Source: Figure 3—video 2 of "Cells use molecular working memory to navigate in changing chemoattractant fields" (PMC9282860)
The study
The authors grow human breast epithelial cells in microfluidic chambers, expose them to controlled gradients of epidermal growth factor (EGF), and combine live imaging with mathematical models to study how signalling by the EGF receptor relates to cell shape and migration.

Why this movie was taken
It shows one tracked MCF10A cell under a gradient followed by an inhibitor. The cell had 5 h of a dynamic gradient of Alexa647-labelled EGF, made progressively shallower, then 9 h of wash-out with 3 µM Lapatinib, which blocks EGF receptor kinase activity. The grey image looks like transmitted light; EGF is not displayed. Coloured dots are the cell's track: green during the gradient, orange during wash-out with Lapatinib. A few red dots are not explained in the caption. The gradient direction is not marked in the two frames checked. One panel; printed clock from -5 to 838 min; frame interval not stated for this movie; scale bar 100 µm.

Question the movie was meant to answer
How does the cell move while the EGF gradient is present, and how does it move after the gradient is washed out with the receptor inhibitor?

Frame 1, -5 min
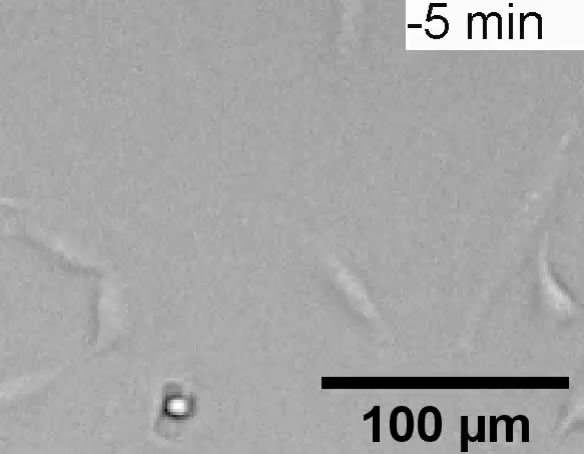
MCF10A cells are non-tumour breast epithelial cells that crawl individually when plated sparsely, and EGF is one of their main motility cues. In work on these and other cells, EGF binding pairs EGF receptors, whose kinase domains phosphorylate one another; Ras–ERK, PI3K and Rac signalling then drive branched actin growth at the front, while myosin contraction retracts the rear. A gradient occupies more receptors on one side, and the cell must amplify that small difference into a single front. Phosphatases and receptor internalisation oppose the signal, so it depends on the balance between activation and removal.

The experiment asks whether movement follows the gradient as it becomes shallower, and what remains once EGF is washed out and Lapatinib blocks the kinase, so that residual receptor activity can no longer be sustained.

At −5 min the cells are presumably still unstimulated. The followed cell lies apart from its neighbours: a pair that seems to touch on one side, and on the other a spindle cell next to a much longer, faint, flat cell. Most are thin, spread and spindle-shaped; the central one is roughly 40 µm long. They therefore already have a long axis, but one still image cannot show a front or motion. The compact, highly refractile body is probably a rounded or dead cell, or debris. No track marks the followed cell yet.

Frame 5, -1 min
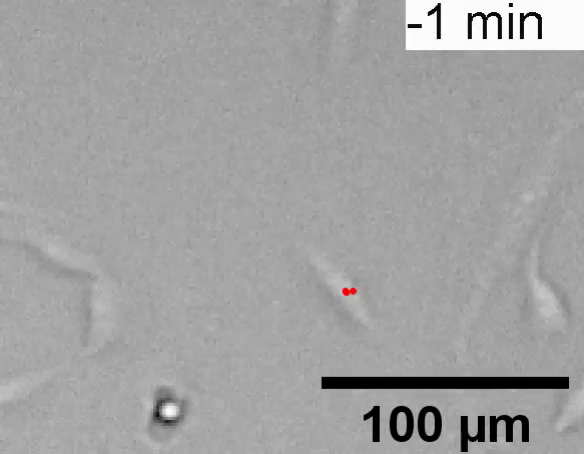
The followed cell is still in its baseline state, and nothing in these four minutes shows directed migration. It keeps its long axis and spindle shape. Its track starts with points only about 3 µm apart, and much of that step is not crawling, because the neighbouring cells and the refractile body shift by a similar amount in the same general direction. The unexplained markers appear while the clock is negative, so they probably denote positions before the EGF gradient.

After allowing for that common shift, the end farther from the neighbouring spindle cell may have reached outward a few micrometres, but the slight loss of contrast makes the thin tip hard to place. Such small, reversible protrusions would fit basal actin turnover, since unstimulated epithelial cells are known to keep probing their surroundings through Rac and Arp2/3 activity. Without a lasting front, the elongated shape gives the cell an axis but does not yet show a preferred direction along it.

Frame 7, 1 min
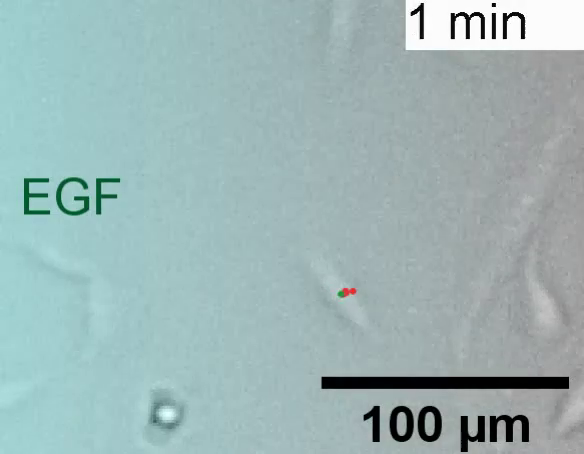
The cells have just entered the EGF phase. The shading labelled EGF is strongest on the side of the touching pair and fades past the followed cell toward its spindle-shaped neighbour. This gives the gradient's direction, but the shading is so smooth that it may be a schematic rather than measured ligand.

The followed cell lies oblique to the gradient, so one tip should meet slightly more EGF than the other. In other epithelial cells, receptors bind EGF and become phosphorylated within about a minute, while ruffling and a stable front take minutes or longer. Signalling may therefore have begun unseen.

The cell keeps its spindle shape, with no clear new protrusion. Its first gradient-phase point lies about 2 µm up-gradient, but the refractile body and the spindle neighbour shift similarly, so this is not evidence of chemotaxis. The possible earlier extension of the EGF-facing tip preceded the gradient and cannot be a response to it. The marker switch at time zero supports reading the earlier points as baseline.

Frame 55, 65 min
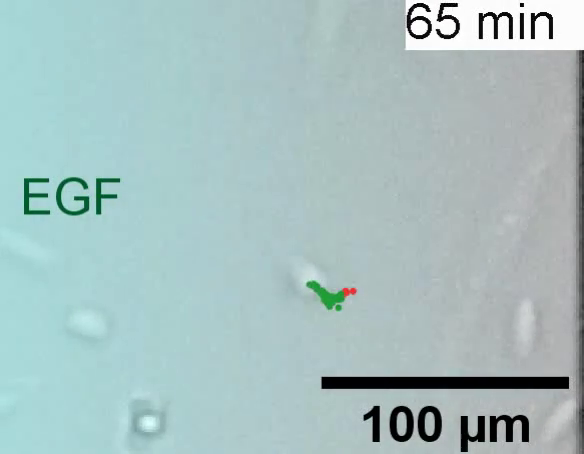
The followed cell has begun net migration toward the EGF side, after most of the hour spent with its track jittering in one cluster. Between about 54 and 65 min it advances roughly 5 µm, while the refractile body shifts only about 1 µm, so most of this late step is real crawling. Over the whole interval, roughly 9 µm remains after subtracting the common shift, directed along the cell's existing long axis toward its EGF-facing tip. The gradient may therefore be choosing which end leads rather than creating a new axis. The cell is now shorter, with its visible body near that tip and its trailing end apparently drawn in, suggesting myosin-driven rear retraction.

The neighbours change sooner: by about 22 min one of the touching pair has become compact and the down-gradient spindle cell is losing its long process. EGF can trigger early contraction in some epithelial cells, but flow or handling stress could also explain this, and one cell cannot prove chemotaxis.

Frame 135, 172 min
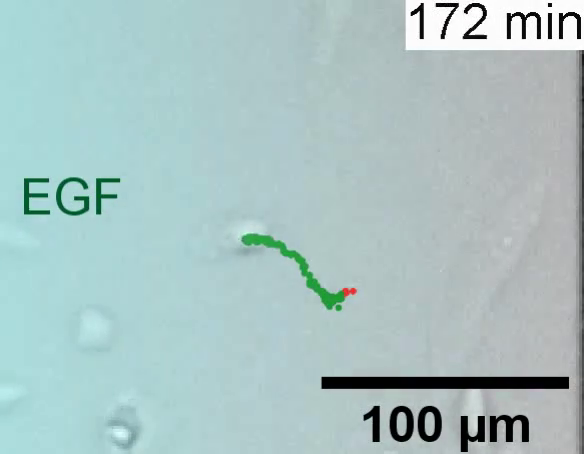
The followed cell migrates steadily toward the EGF side, covering about 31 µm net while its path bends until it runs nearly straight up the gradient. By 84 min its body has swung toward the gradient axis, and by 100 min it is compact. It then flattens, with a faint, broad skirt toward EGF, probably a lamella built by Rac- and Arp2/3-driven actin. This reorientation weakens my suggestion that the gradient merely chose an end of a fixed axis.

Its speed falls from about 0.5–0.6 µm/min before 100 min to 0.1–0.2 after about 120 min. A shallower gradient, receptor internalisation or stronger adhesion during spreading could each explain this.

The down-gradient spindle also starts travelling, mostly across the gradient but partly toward EGF, until it is almost hidden under the scale label. The long flat cell beside it only creeps along its own axis, by about 10 µm, and the compact up-gradient cell stays nearly put. The cells therefore do not share one speed or direction in the same gradient. The refractile body drifts about 9 µm toward EGF without that compact cell following, so it is now an unreliable drift reference.

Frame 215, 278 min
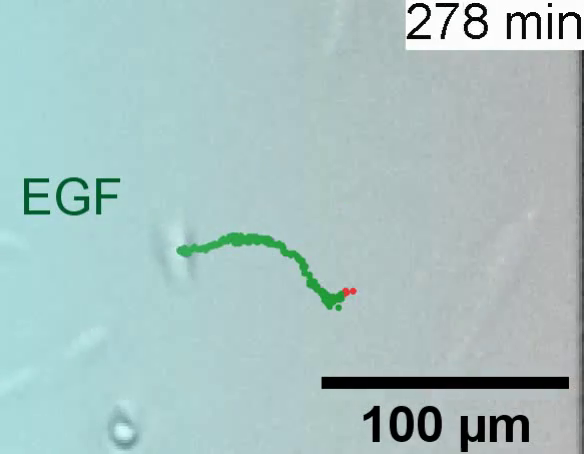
The followed cell keeps migrating up the EGF gradient, but in bursts: about 27 µm net, with roughly 5 µm drift sideways. It creeps while flattened until about 206 min, then covers some 18 µm by 244 min (about 0.5 µm/min), before slowing to near 0.1. The refractile body barely shifts here, so this is crawling.

The burst corrects my picture of a lasting slowdown: receptor loss or a shallower gradient had not disabled motility. For the second time, speed comes with a compact body and slowness with a spread one. Probably the rear releases and myosin gathers the body forward, then new adhesions and spreading hold it back.

After 244 min the cell elongates across the gradient, to about 25–30 µm. That could be a broad, EGF-facing lamella or polarity relaxing into a sideways spindle. The compact up-gradient neighbour also becomes a spindle, barely travelling, so weaker directional input or receptor desensitisation is possible, though the unchanged shading cannot confirm it.

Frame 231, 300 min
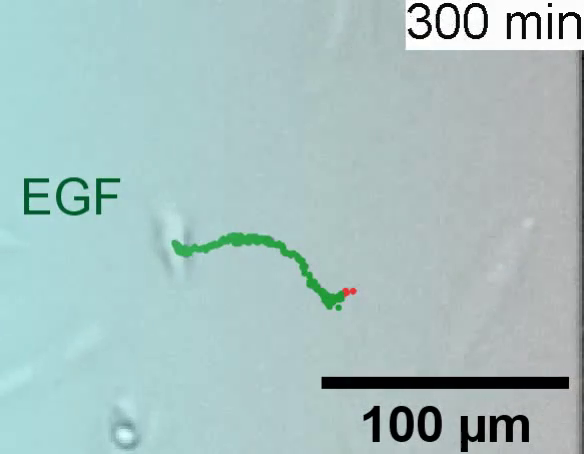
The followed cell ends the gradient phase still creeping toward EGF, but part of its motion now runs along its own long axis. It covers about 4 µm in 22 min, close to 0.17 µm/min. Its track bends mostly after about 290 min, roughly equally up and across the gradient. The refractile body shifts about 2 µm the other way, so common drift is an unlikely cause.

The cell stays an oblique spindle of about 27 µm, so the turn slightly favours a tip-led, sideways polarity over a broad EGF-facing lamella. Weaker directional input could let shape and adhesions steer more, but so small a bend could also be a shifting cell centre.

Down-gradient, the original spindle is out of view, and the visible cell is the long flat one. It draws in its far tip by about 4–5 µm, near 0.2 µm/min, so its rear is already retracting while EGF is still present.

The overlay still indicates EGF. Over five hours the followed cell has moved roughly 65–70 µm net after allowing for early common drift, mostly up-gradient, which sets the comparison for Lapatinib.

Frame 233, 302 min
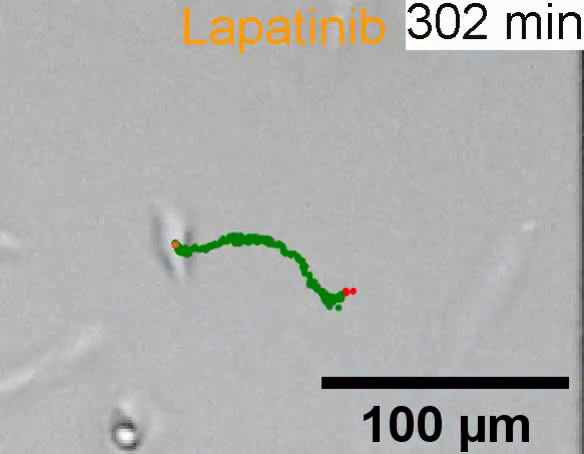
The followed cell has just passed from EGF gradient to wash-out with Lapatinib, and it has not yet visibly responded. Its first wash-out position lies within about 1 µm of its last gradient position, and it keeps the same oblique spindle shape. The neighbours also hold their shapes, so the medium switch causes no immediate retraction or displacement.

Lapatinib occupies the receptor's ATP pocket, so it can also stop signalling from EGF-bound receptors already in endosomes, which wash-out alone would leave active. In other epithelial cells, phosphatases strip phosphate from blocked receptors within minutes, but actin networks, adhesions and downstream signals can outlast this. An unchanged cell at this point therefore cannot distinguish incomplete inhibition from retained polarity.

The EGF shading disappears all at once, which marks the end of the gradient phase but does not measure how fast ligand cleared. The coming comparison is whether the up-gradient bias persists, and for how long.

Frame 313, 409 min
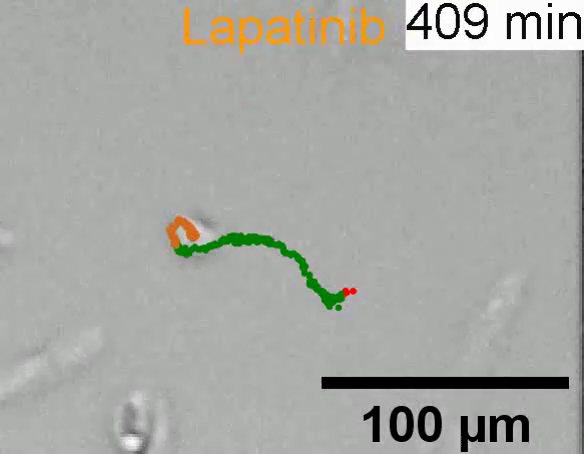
The followed cell has lost its up-gradient bias under Lapatinib, but it still crawls. It first continues along its long axis, across the former gradient, covering about 6 µm by 318 min and 5 µm more by 340 min, becoming compact on the way. This supports a tip-led polarity at the end of the gradient phase. It then turns back, ending about 8 µm down-gradient, at roughly 0.1–0.2 µm/min while it flattens into an asymmetric wedge. The up-gradient spindle, now met end to end by a cell from the field edge, barely shifts, so common drift does not explain the reversal.

Polarised actin and adhesions probably outlasted receptor activity briefly, then lost their directional bias. Basal Rac activity or integrin signalling could still drive movement without the receptor. One reversal cannot separate random turning from loss of EGF memory.

The long down-gradient cell shortens as its far end draws in by a further 22 µm or so. Its rate, about 0.2 µm/min, matches that in the last half hour of EGF, so this retraction is not a response to Lapatinib.

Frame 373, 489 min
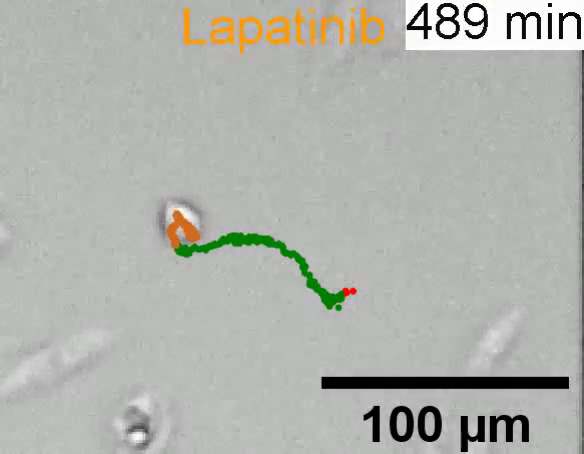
The followed cell nearly stops under Lapatinib, then abruptly contracts. It stays a flattened wedge with almost no track advance until at least 462 min, and by 476 min it is compact and highly refractile. Its tracked position jumps about 11 µm, roughly equally toward the former EGF side and across it. Much of that step is probably cell shape rather than crawling: the broad down-gradient side is drawn in, so the cell centre recoils. Myosin contraction overcoming weakened adhesions would explain the speed. By 489 min the outline is more angular, perhaps from early re-spreading. Mitotic rounding or early cell death remain possible, but neither division nor blebbing is seen.

The jump restores no steady up-gradient bias: since wash-out began, the cell's net shift of about 13 µm is almost entirely across the former gradient.

The down-gradient cell meanwhile glides some 10–14 µm along its own long axis, mostly across the former gradient, while the up-gradient spindle barely moves. Translocation therefore continues in Lapatinib, but follows each cell's own shape rather than a shared direction.

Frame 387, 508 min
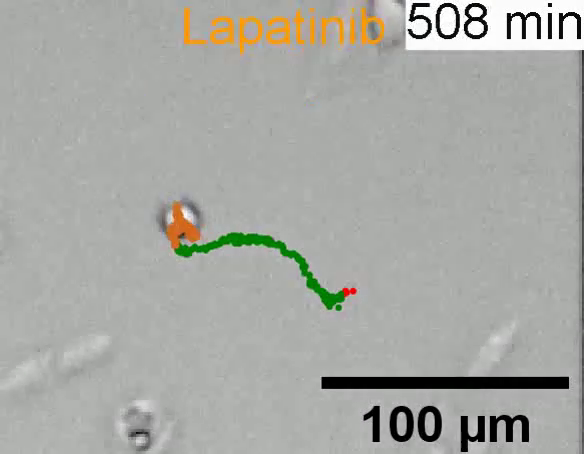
The followed cell has rounded up and is probably held by only weak contacts, so it rocks back and forth rather than crawling. Its outline goes from angular to a nearly circular, strongly refractile body about 15 µm across by 500–508 min. This argues against the early re-spreading I suggested at 489 min.

The cell first slips a few micrometres toward the refractile body. It then swings roughly 10 µm the other way by 505 min, and recoils about 6–7 µm in the last three minutes, ending almost where it began. The neighbours barely shift, so stage drift cannot explain this. At around 2 µm/min the recoil far exceeds the cell's earlier crawling speed, and it runs across the former gradient. Flow pulling on a tethered cell, or cortical contraction, could cause it.

Mitotic rounding, where rising cortical tension and adhesion disassembly turn a cell into a sphere, now fits better, but no cleavage is visible. Lapatinib-induced detachment or early death remains possible.

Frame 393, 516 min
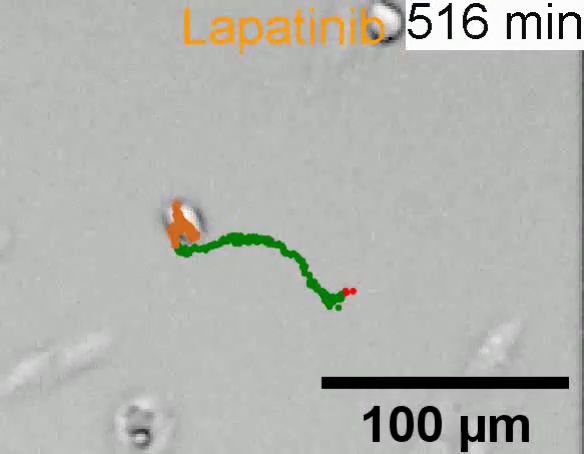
The followed cell stops being a sphere and elongates, with almost no net movement. It is still round at 510 min, but by 513 min it has become an oblique oval, which persists at 516 min. It remains highly refractile, so it has not flattened or resumed crawling. Elongation about 35 min after rounding would suit anaphase, when the spindle and polar cortex lengthen a dividing cell. Lapatinib need not prevent this, because cells past the G1 restriction point can generally divide without further EGF. However, no furrow is visible and the track dots hide part of the cell, so early re-spreading or deformation by flow remains possible.

A second cell, at the field edge on the side opposite the refractile body, rounds progressively. It was already gathering at 508 min, gains a sharp refractile rim between 510 and 513, and is nearly spherical by 516. Two rounded cells keep drug-related or flow-related detachment plausible alongside mitosis. The long down-gradient cell also appears slightly shorter and broader, whereas the up-gradient pair holds its shape.

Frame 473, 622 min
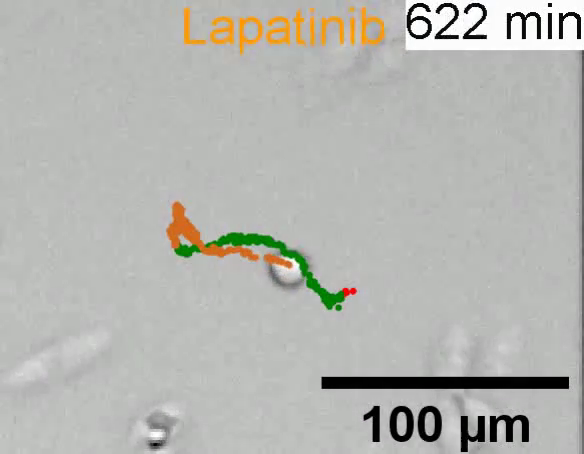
The followed cell now travels fast down the former gradient, so Lapatinib has not abolished motility, only its bias toward EGF. It stays put until about 553 min, flattens partly by 569, then elongates along its path and nearly retraces its outward route: about 47 µm net, accelerating from roughly 0.5 to 1.1 µm/min over the last 20 min, before looking round by 622. The up-gradient neighbours barely move, ruling out stage drift. Weakly adherent movement of this kind probably relies on myosin contractility and basal protrusion, with persistence that no longer needs the receptor. Flow pushing a loosely attached cell remains possible, as the refractile body shifts about 6 µm the same way. The reversal begins over four hours after wash-out, so it more likely reflects uncued turning than active repulsion.

The followed cell remains single, so my anaphase reading was probably wrong. The rounded edge cell, however, lengthens at 564 min, furrows at 566 and is two bodies by 569 that then flatten, which is division despite Lapatinib. Another spread cell emerges from under the scale bar beside the long down-gradient cell after about 590 min, so it migrated in.

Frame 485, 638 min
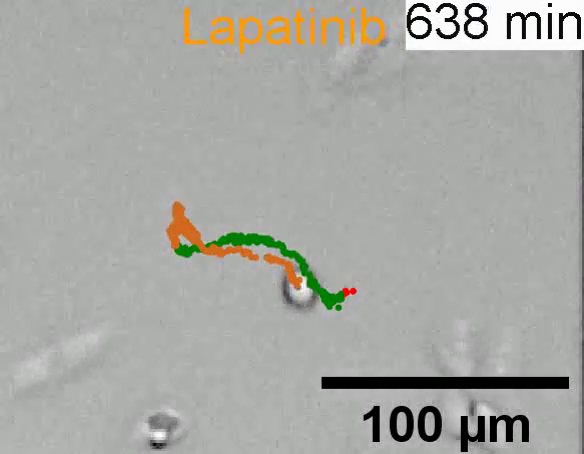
The followed cell turns and keeps crawling under Lapatinib, now mostly across the former gradient. It advances about 9 µm, quickest until about 628 min (near 0.8 µm/min) and then at roughly 0.3. The round body stretches into an oval along the new path, briefly loses contrast around 633 min as though flattening, and is compact and refractile again by 636–638. This suggests repeated weak protrusion and myosin-driven gathering without firm spreading.

The refractile body shifts only about 1 µm and the up-gradient spindle stays put, so the turn weakens my suggestion of a steady flow push. The cell has now undone most of its EGF-phase displacement, ending about 15 µm from where that phase began. Its new bend roughly parallels its outward route a few micrometres away. Epithelial cells are known to deposit laminin as they migrate, so it may be following its own matrix trail, though one uncued turn could match by chance.

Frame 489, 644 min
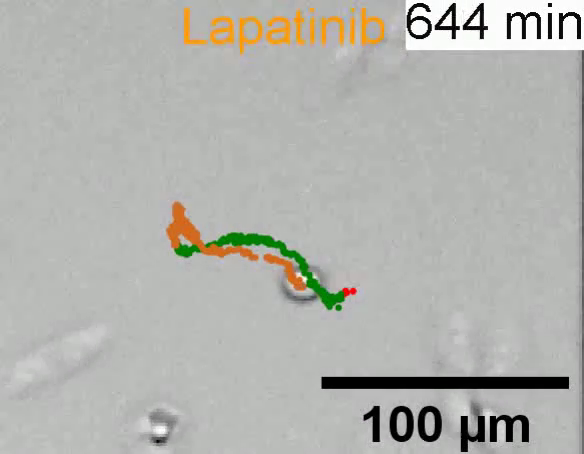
The followed cell pauses under Lapatinib, staying rounded instead of extending its turn. Its tracked position moves only about 1–2 µm in six minutes, no more than the jitter of its outline, and no lasting protrusion or rear retraction appears. The stop fits the weak grip I inferred earlier: basal protrusions may still form, but without firm adhesions or receptor-driven polarity they probably fail to pull the body far.

The body looks slightly broader, with a softer rim, by 644 min. The refractile body and the spindle neighbour also change in contrast while holding position, so a small focus shift could account for this, and re-spreading cannot be claimed. The same caution applies to the brief flattening I suggested at 633 min. The cell now overlaps its outward route, but resting there neither supports nor rules out matrix-trail guidance.

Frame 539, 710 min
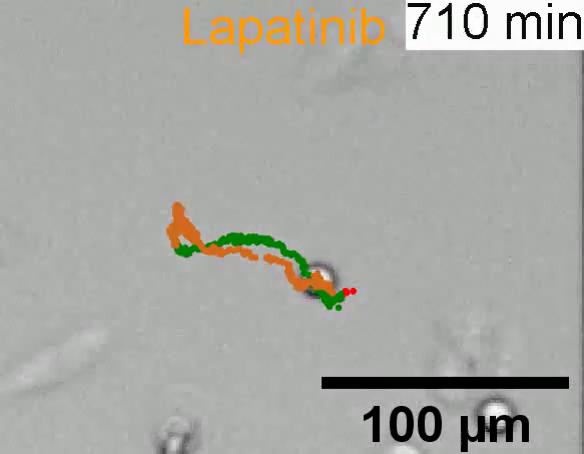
The followed cell keeps moving under Lapatinib, but gains little ground. It shifts about 5 µm down the former gradient by 654 min, then hovers until about 676. By 686 it has stretched into an oval and reached roughly 5 µm further along its outward route, but by 700 it has drawn back and rounded again. Its net shift is only about 6 µm. This fits a protrusion that never gains firm adhesions, so cortical myosin tension pulls the body back. Overlapping its old route keeps matrix-trail guidance possible, but the retreat weakens it.

The refractile body also shifts about 7 µm, partly down-gradient, so flow may contribute to the first step. The up-gradient spindle holds its place and looks thinner, so the stage has not drifted.

Beside the down-gradient cell, another cell rounds by 654 min and stays round through 710. That could be mitotic rounding or detachment; no division is visible, though the scale label hides part of it.

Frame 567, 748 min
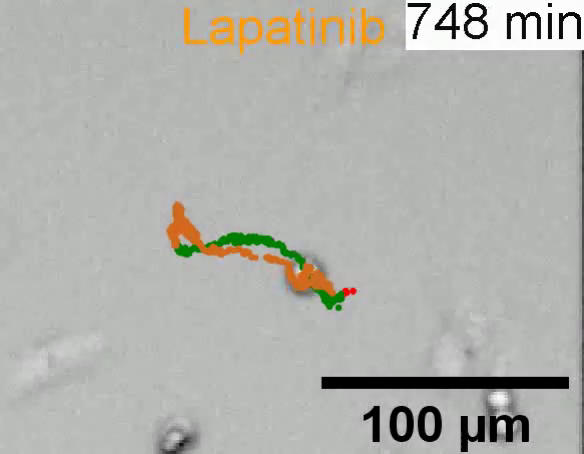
The followed cell stays mostly round and makes one short shift in Lapatinib rather than resuming migration. It moves about 4 µm sideways by 718 min and about 5 µm toward the former EGF side by 724. It then holds there, except for a brief excursion of about 5 µm across the former gradient at 742–745 min, when its outline turns irregular, and it is back by 748. The refractile body barely moves, so flow is a less likely cause. Brief protrusion or cortical contraction on weak adhesions would explain both movements, and so small a step does not show restored EGF bias.

Beside the down-gradient cell, the cell that rounded by 654 min becomes irregular at 724 and looks like two smaller bodies from about 727, probably cytokinesis, although the scale label hides part. This favours mitotic rounding over detachment. In other mammalian cells, S, G2 and M together last roughly ten hours or more, so it may have passed the EGF-dependent G1 restriction point before Lapatinib arrived.

The up-gradient spindle looks shorter and less even at 748 min, possibly an early retraction, but one frame could be focus.

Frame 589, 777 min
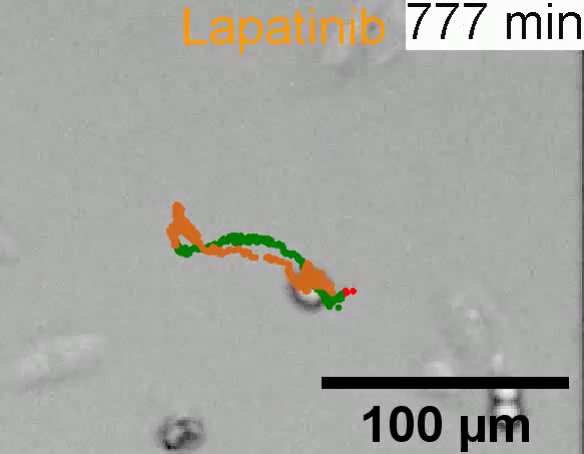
The followed cell rocks in place under Lapatinib instead of migrating, much as it did around 489–508 min, and its surface briefly becomes very active. It first swings about 5–6 µm across the former gradient, away from the refractile body, turning angular and stretched by 756 min. At 758 it throws out a pale lobe about 9 µm long, and at 761 a smaller lobe shows in another direction. By 764 the lobes are gone and the round body lies about 10 µm away on the other side of its start, having moved at more than 1 µm/min; it then creeps only slightly until 777. The up-gradient spindle holds its place and the refractile body shifts only a few micrometres, so stage drift cannot explain it. Lobes that appear and vanish within minutes suggest protrusions that failed to anchor, or large blebs pushed out by cortical myosin tension. Blebbing can accompany weakly adherent migration or early death, and unlabelled images cannot separate these.

The two bodies beside the down-gradient cell stay together and refractile, fitting daughters that have not yet respread, perhaps because Lapatinib limits receptor-driven Rac activity.

The up-gradient spindle keeps roughly its length, so the retraction I suggested at 748 min was probably a contrast change.

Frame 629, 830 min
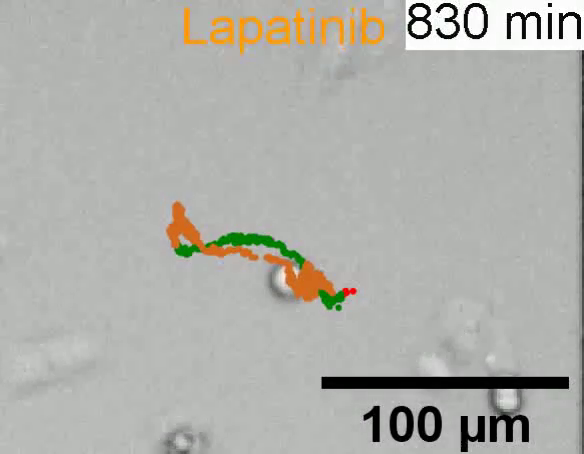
The followed cell drifts back toward the former EGF side under Lapatinib while staying round, so it moves without rebuilding a spread front. After a brief dip away from its path, it covers most of the distance between 788 and 804 min (about 0.5 µm/min), then creeps at 0.1–0.2, ending about 10 µm from its 777 min position. The refractile body shifts only about 3 µm in a different direction, and the up-gradient spindle stays put, so stage drift or uniform flow fits poorly. Weak protrusion with cortical contraction is likely. A single short step does not show regained EGF bias: the cell remains over 40 µm down-gradient of its wash-out start.

A cell at the edge, possibly a daughter of the earlier division, lengthens a thin process by about 6 µm up to 804–814 min, then draws it back by a few micrometres around 820. A shorter process remains, and it looks faint at 830 only because that frame has low contrast. Partly reversible protrusion therefore survives Lapatinib, weakening my suggestion that the drug alone keeps the other presumed daughters round. By 830 only one of those is clear, the second probably hidden by the label.

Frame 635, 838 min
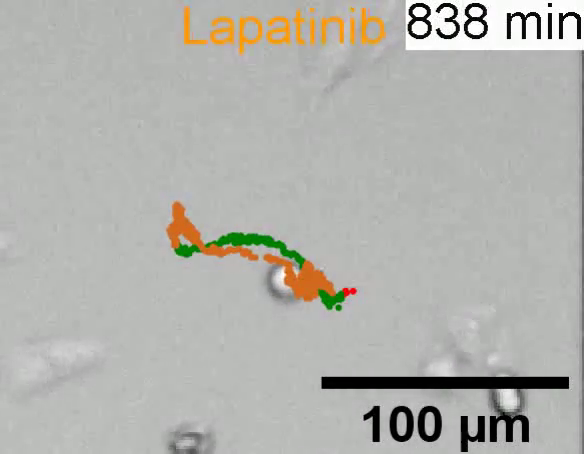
The followed cell ends the movie round and nearly stationary under Lapatinib, its slow drift toward the former EGF side having stalled within about 1 µm. It rebuilds no spread front, so that drift was not the start of renewed up-gradient migration.

The cell at the edge opposite the refractile body keeps its thin process, at roughly the length it had after the partial withdrawal around 820 min. Its clearer look at 833 min is restored contrast rather than a new extension. A process held this long suggests basal, probably Rac- or integrin-supported actin and adhesion without receptor kinase activity. The up-gradient spindle keeps its place.

Overall, the followed cell travelled roughly 65–70 µm net, mostly up-gradient, in five hours of EGF, then spent nine hours wandering, reversing and stalling, finishing about 40 µm back down-gradient. Receptor signalling thus appears more necessary for sustained direction and spreading than for movement itself. Wash-out and inhibition came together in this movie, however, and one cell cannot separate their effects or exclude flow and declining health.

